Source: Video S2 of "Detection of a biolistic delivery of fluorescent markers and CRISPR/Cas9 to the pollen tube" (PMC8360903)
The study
The authors shoot DNA-coated gold particles (0.6 µm) into pollen and use fluorescent reporters to find which pollen cells express the delivered genes. Pollen of this species has a vegetative cell enclosing a generative cell, the precursor of the two sperm cells.

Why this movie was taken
It is part of the tests of bombarded pollen in vitro. Pollen of a transgenic Nicotiana benthamiana line (AtUBQ10p::H2B-mClover, green, nuclei) was bombarded with an H2B-tdTomato plasmid (magenta, nuclei expressing delivered DNA; the figure legend gives the 35S promoter, the main text differs) and cultured on agarose germination medium. Single panel: bright field merged with both fluorescence channels; green plus magenta looks white. The line's green is weaker in generative than in vegetative nuclei. Printed arrows mark vegetative nuclei, arrowheads generative nuclei. Clock: hours:minutes after bombardment, 08:30 to 12:00, 15 frames, so about 15 min apart. Scale bar length is not stated for the video.

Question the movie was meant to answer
What happens to the labelled nuclei of bombarded pollen over time, and where are they?

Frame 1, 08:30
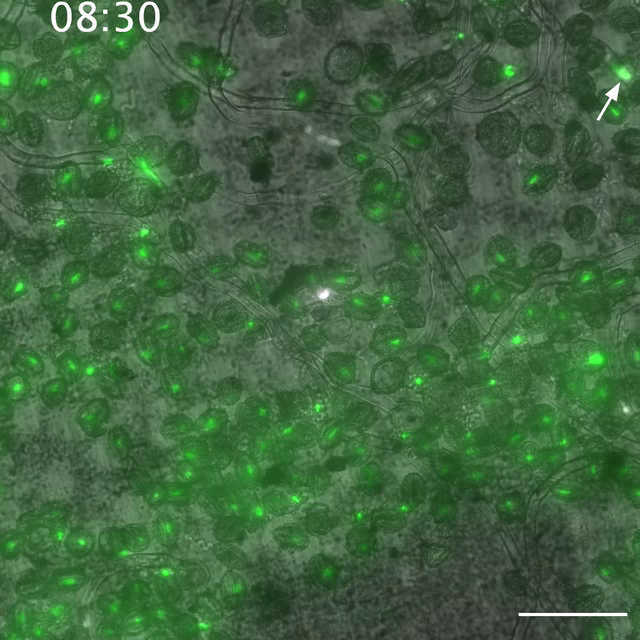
Each pollen grain is a cell within a cell: the vegetative cell builds the tube by tip growth, and the generative cell rides inside it, normally dividing in the tube in Nicotiana to form two sperm. In growing tubes, the vegetative nucleus and generative cell usually leave the grain and follow the advancing tip. H2B-mClover is built into chromatin, so it shows where the line's nuclei are. H2B-tdTomato should appear only where a gold particle has crossed the wall and membrane and its DNA has been transcribed and translated. The experiment asks which nuclei carry this new histone, and whether those cells still germinate and transport their nuclei.

By 08:30 the population is mixed. Most grains have no obvious tube, and many hold one compact mClover nucleus, probably vegetative given its stronger label. Others look nearly dark, perhaps through lack of the transgene, poor viability or focus. Some grains have germinated, and long tubes cross the field. Delivered expression is rare: the arrowed vegetative nucleus carries clear tdTomato signal that equally bright mClover nuclei elsewhere lack, so that cell survived long enough to make the protein. A curved wall beside it is probably its own tube. A few other double-signal spots, including a strong one beside dark debris, are unmarked, and autofluorescence is possible. A faint rod-and-dot pair is equally bright in every channel, so it probably only refracts the transmitted light. No generative nucleus is marked yet.

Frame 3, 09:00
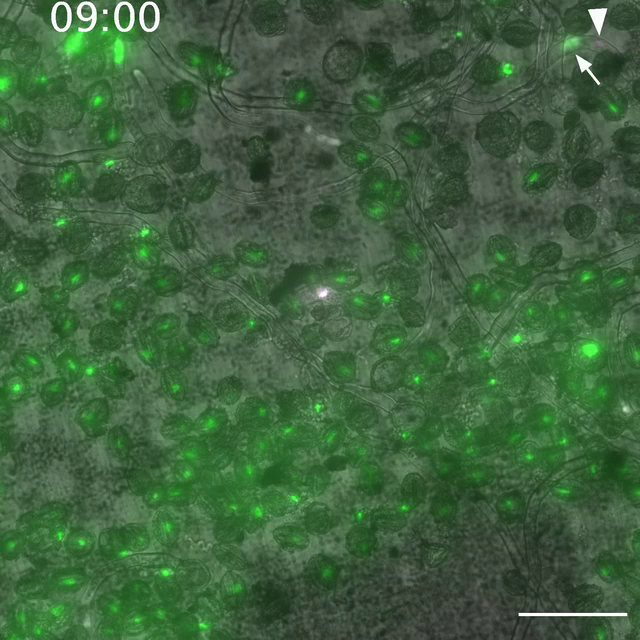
The bombarded cell is alive, with a tube already formed, and is moving its nuclei along it. Its arrowed vegetative nucleus advanced in both 15-minute steps, somewhat less in the second, covering just over half a scale-bar length, and stretched along its path at 08:45. Faint tube walls flank it from 08:45 and by 09:00 run on ahead of it across older tubes, so it rides behind the growing end. A fainter nucleus now follows it about a quarter of a scale-bar length behind, marked as generative. It looks mainly H2B-tdTomato-positive, as expected where the line's mClover is weak. The pair therefore travels vegetative nucleus first, probably linked as a male germ unit and carried by the tube's cytoskeletal motors.

Tagged histone in the generative nucleus suggests that the delivered gene was expressed in that cell, which has its own membrane, but transfer from the vegetative cytoplasm cannot be excluded.

A spindle-shaped mClover nucleus without visible tdTomato moved farther, and apparently faster in the second step, so such transport is not peculiar to cells expressing delivered DNA. Most grain nuclei stayed put. The double-signal spot beside debris also stayed in place, making autofluorescence or dead material more likely, though not proven.

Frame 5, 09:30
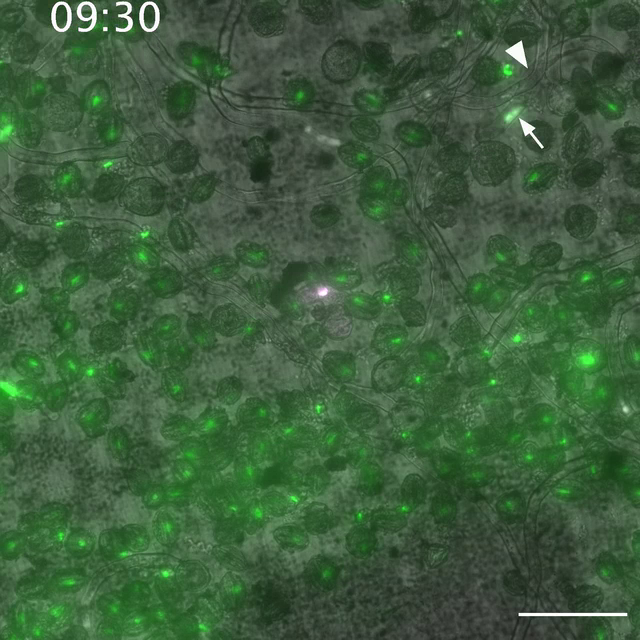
The bombarded cell keeps growing at its tip and draws its vegetative nucleus along behind. At 09:15 the tube's rounded tip abuts a large ungerminated grain; by 09:30 the tip has advanced about a third of a scale-bar length and that grain has been displaced, so the tube very probably pushed it aside. The vegetative nucleus moves faster than before, covering about nine-tenths of a scale-bar length with the larger step first, and stays a little over a third of a scale-bar length behind the tip. It is blurred and drawn out along its path at 09:15, then compact and strongly positive for both histones at 09:30. Its sharper signal may only mean that it has come into focus. Transport that keeps pace with the tip fits motors on the tube's cytoskeleton, and in Arabidopsis tubes this nucleus also holds a fixed distance from the tip [PMC7529407].

The arrowhead marking the generative nucleus follows the same course, so the order is kept. Its signal is barely visible now, and the gap widens to about four-tenths of a scale-bar length, which could reflect a flexible linkage or uncertain placement of so faint a nucleus.

Elsewhere, bright mClover nuclei leave or appear near the field's edge, while most grain nuclei remain in place, as does the double-signal spot beside debris.

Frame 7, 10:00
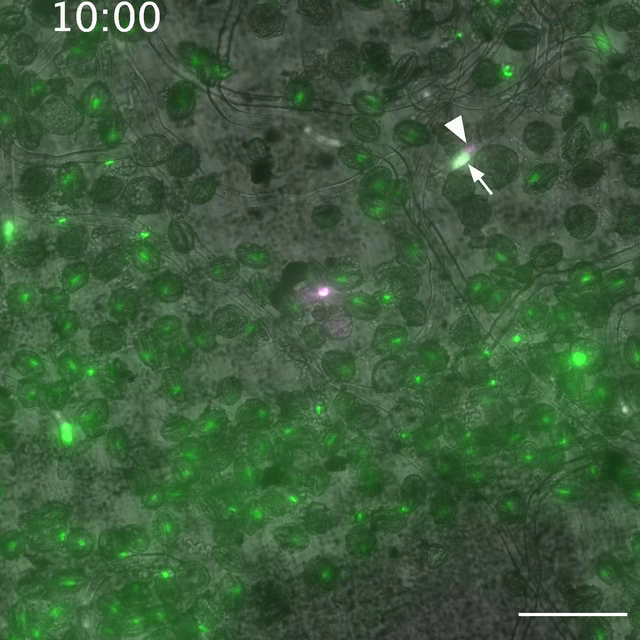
The bombarded cell's generative nucleus has caught up with the vegetative nucleus, so the two now lie almost touching. The vegetative nucleus slows, advancing just over six-tenths of a scale-bar length with the second step somewhat larger. The generative nucleus, only a faint trace at 09:45, makes its larger jump in the second step and reappears with mainly H2B-tdTomato signal, closing the gap from about a third to an eighth of a scale-bar length. This makes real stretch and recoil between them likelier than marker placement alone, and fits a flexible male germ unit. Separate motors pulling each nucleus at its own rate are also possible.

The rounded tube tip is visible at 09:45, about a third of a scale-bar length ahead of the vegetative nucleus, so the nuclei ride just behind the growing end. Ungerminated grains in its way shift position by 10:00, probably pushed by the advancing tube.

Cells lacking delivered signal behave similarly: a bright mClover nucleus near the field's edge looks drawn out at 09:45 and compact at 10:00, covering a similar distance. The double-signal spot beside debris remains still.

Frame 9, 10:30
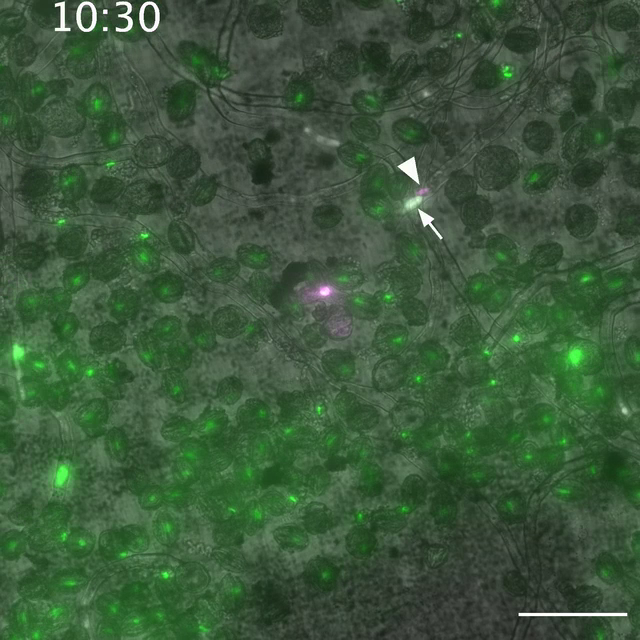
The bombarded cell now carries its two nuclei as a unit. The vegetative nucleus advances about three-fifths of a scale-bar length, slightly faster in the second step, and the generative nucleus keeps nearly the same close distance behind, about an eighth of a scale-bar length. Such matched movement strengthens the case for a physically linked male germ unit, though coordinated motors could also do this. The tube wall is sharply visible behind the pair, curving past the grains that shifted earlier, which move only slightly more and then stay put, probably because the growing tip has passed them.

The generative nucleus is sharper and still mainly H2B-tdTomato-positive, perhaps only from better focus. It remains a single body, with no sign of division into sperm. The vegetative nucleus is compact at 10:15 and longer again at 10:30, so it deforms reversibly.

Nuclei without obvious delivered signal differ in pace. One near the field's edge covers just over a scale-bar length, while another slows after a drawn-out phase. Transport rates therefore vary between tubes, and the bombarded cell falls within that range.

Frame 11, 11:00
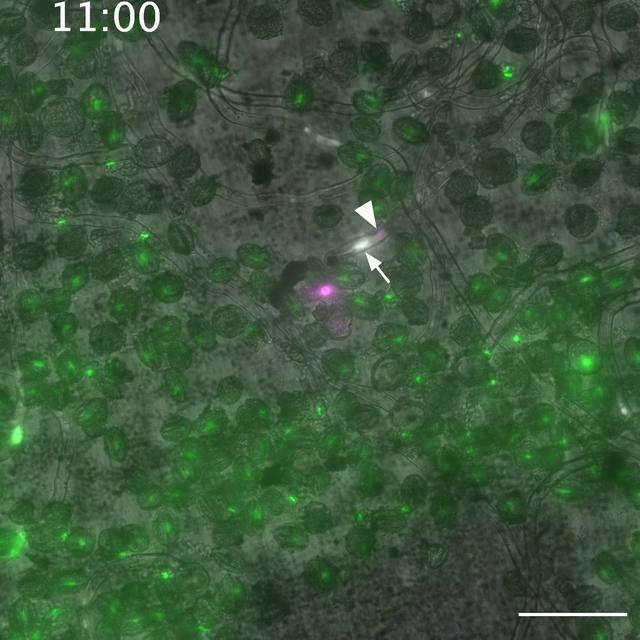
The bombarded cell is still extending its tube and delivering its two nuclei behind the tip, vegetative first. At 10:45 the rounded tip stands out about four-tenths of a scale-bar length ahead of the vegetative nucleus; by 11:00 it has grown on by more than a quarter of a scale-bar length, toward the dark debris, and the nucleus is slightly closer to it. The vegetative nucleus covers about three-fifths of a scale-bar length, mostly in the second step, so its pace varies while it roughly keeps station behind the tip. The generative nucleus keeps its close spacing at 10:45, then trails slightly as the leader speeds up and lengthens along the tube. A flexible link under tension would do this, though nuclear stretching alone could contribute.

The vegetative nucleus dims and then brightens, probably from focus. The generative nucleus remains single and mainly H2B-tdTomato-positive, with no sign of mitosis.

Two bright mClover nuclei in other tubes slow as the bombarded cell speeds up, a third barely moves, and a fourth, in a tube at the edge of the field, creeps and then speeds up. Each tube therefore seems to set its own rate, rather than the population responding to a shared change in conditions.

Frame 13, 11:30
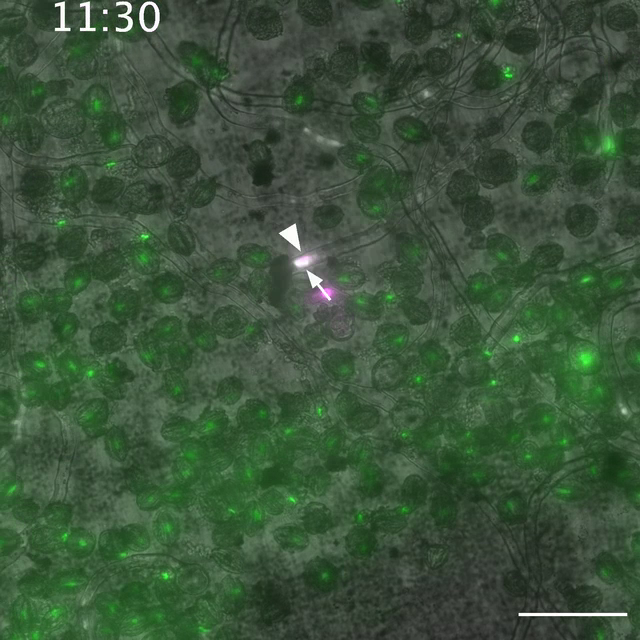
The bombarded cell's generative nucleus closes the gap that opened in the last interval and draws alongside the vegetative nucleus. The vegetative nucleus still advances about three-fifths of a scale-bar length, slightly slower in the second step, while its partner covers more ground. This second stretch-and-recoil cycle strengthens the case for an elastic male germ unit, although separate motors remain possible. Both are blurred at 11:15, then form one compact, bright body at 11:30; at both times the H2B-tdTomato-rich signal lies along one flank of the vegetative nucleus rather than clearly behind it. This is probably two nuclei side by side in the tube, partly overlapping in projection, not fusion or division.

The nuclei have reached the dark debris, which shifts and changes outline as the tube walls run up to it, probably because the tip, now hidden, pushes it. The tube wall stays visible behind them. The nearby stationary spot, bright in both channels at the start, now reads mainly as tdTomato: its mClover-channel signal has faded while the tdTomato channel stayed strong.

Elsewhere, one mClover nucleus slows, another shifts and returns, and two others leave the field.

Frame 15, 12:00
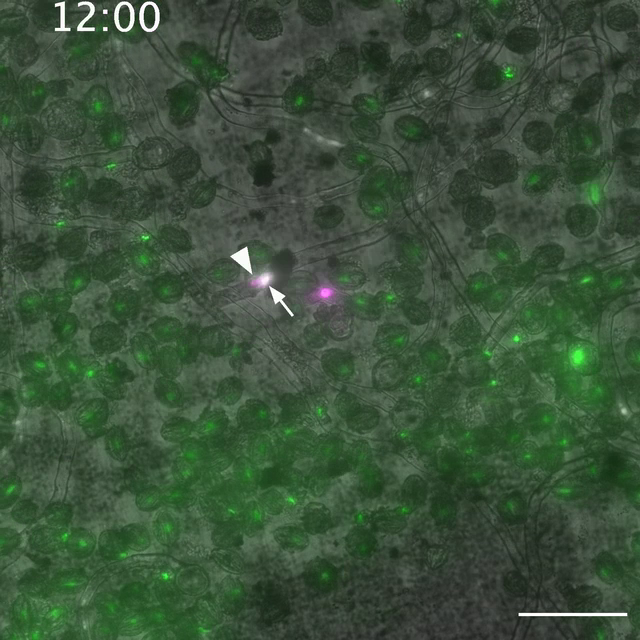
The bombarded cell's two nuclei swap order while still moving forward. At 11:45 the H2B-tdTomato-rich generative nucleus trails, but by 12:00 it lies ahead of the vegetative nucleus, having travelled about twice as far in the second step. The vegetative nucleus advances about two-fifths of a scale-bar length overall, slower than before. The close pair may have turned within the tube, or the generative cell may have slid past under its own motor-driven transport. "Vegetative first" is therefore not a fixed order, and an elastic tether alone does not explain the overtaking. In tobacco tubes, losing microtubules makes generative-first tubes more common [PMC11211427], so microtubules help to keep the order, though nothing here reports their state. The generative nucleus shows no division.

The tube has probably pushed past the dark debris, which now lies behind the nuclei; faint walls run ahead of them across an older tube, and nearby grains shift.

The neighbouring tdTomato spot stays put, so whether it is a nucleus remains unresolved. Twelve hours after bombardment, the marked cell still transports both its labelled nuclei, as an mClover nucleus elsewhere also travels.

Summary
Nicotiana pollen is a vegetative cell that grows a tube at its tip and carries a generative cell inside it. Most grains here keep their mClover nuclei in place with no obvious tube, while nuclei in other tubes travel at differing rates. Delivered expression is rare. One marked cell has a vegetative nucleus carrying both histones at 08:30, and a following generative nucleus, mainly H2B-tdTomato-positive, is marked by 09:00. The vegetative nucleus advances in every interval, a little over four scale-bar lengths in all, repeatedly lengthening and compacting, probably under cytoskeletal pull. Tube walls flank it from 08:45. The rounded growing tip is visible at 09:15, 09:30, 09:45, 10:45 and 11:00, each time about 0.3 to 0.4 scale-bar length ahead of the nucleus, so nuclear travel keeps pace with tip growth; the tube displaces grains and probably debris on its way. The generative nucleus lags around 09:30, catches up by 10:00, keeps close company through 10:30, trails slightly at 11:00 and lies alongside at 11:15 and 11:30. It trails again at 11:45 and lies ahead at 12:00.

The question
The labelled nuclei of the marked bombarded cell leave their starting region and move together along the pollen tube, just behind its tip, staying separate, undivided and labelled until 12:00. The vegetative nucleus leads from 09:00 to 11:00 (09:30, 10:30, 11:00) and at 11:45, the two are side by side at 11:15 and 11:30, and the generative nucleus leads at 12:00. The frames at 10:45 and 11:00 best show both nuclei, the tube and its tip. Nuclei lacking obvious delivered signal also travel, so bombardment did not visibly abolish transport. The movie answers clearly for this cell but only partly for bombarded pollen in general: one cell is followed, germination was not seen, and signal in the generative nucleus does not prove DNA delivery into the generative cell.

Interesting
1. The nuclei swap order between 11:45 and 12:00, after lying side by side at 11:15 and 11:30. The male germ unit may rotate, or each nucleus may have its own transport. In tobacco, microtubule loss widens the gap and makes generative-first tubes more common [PMC11211427]. The swap is fairly certain in projection, its cause is not. Faster three-dimensional imaging with a generative-membrane marker, plus actin or microtubule inhibitors, would separate these.

2. The vegetative nucleus shifts toward relatively more tdTomato: its tdTomato signal over background at least doubles between 08:30 and 11:30, while mClover in a stationary nucleus elsewhere falls by about half. mClover fading, probably bleaching, explains part of the shift but not the tdTomato rise, which continued synthesis or maturation could give, as could focus. In the stationary spot near the debris the change is mainly mClover loss. A grain beside it gains faint tdTomato signal until about 10:45, then loses it. Confidence is moderate for the vegetative nucleus, low for the others. Quantify both channels, with unbombarded and promoterless-plasmid controls and a translation inhibitor.

3. The generative nucleus is still single at 12:00. In cultured Nicotiana tabacum it divides 8 to 12 h after germination, and most have divided or are dividing by 13 h [PMC3305590], so here it may simply be pending, or tagged histone or bombardment may delay it. The absence is fairly certain, a delay is speculative. Longer imaging of many bombarded and unbombarded tubes would test it.

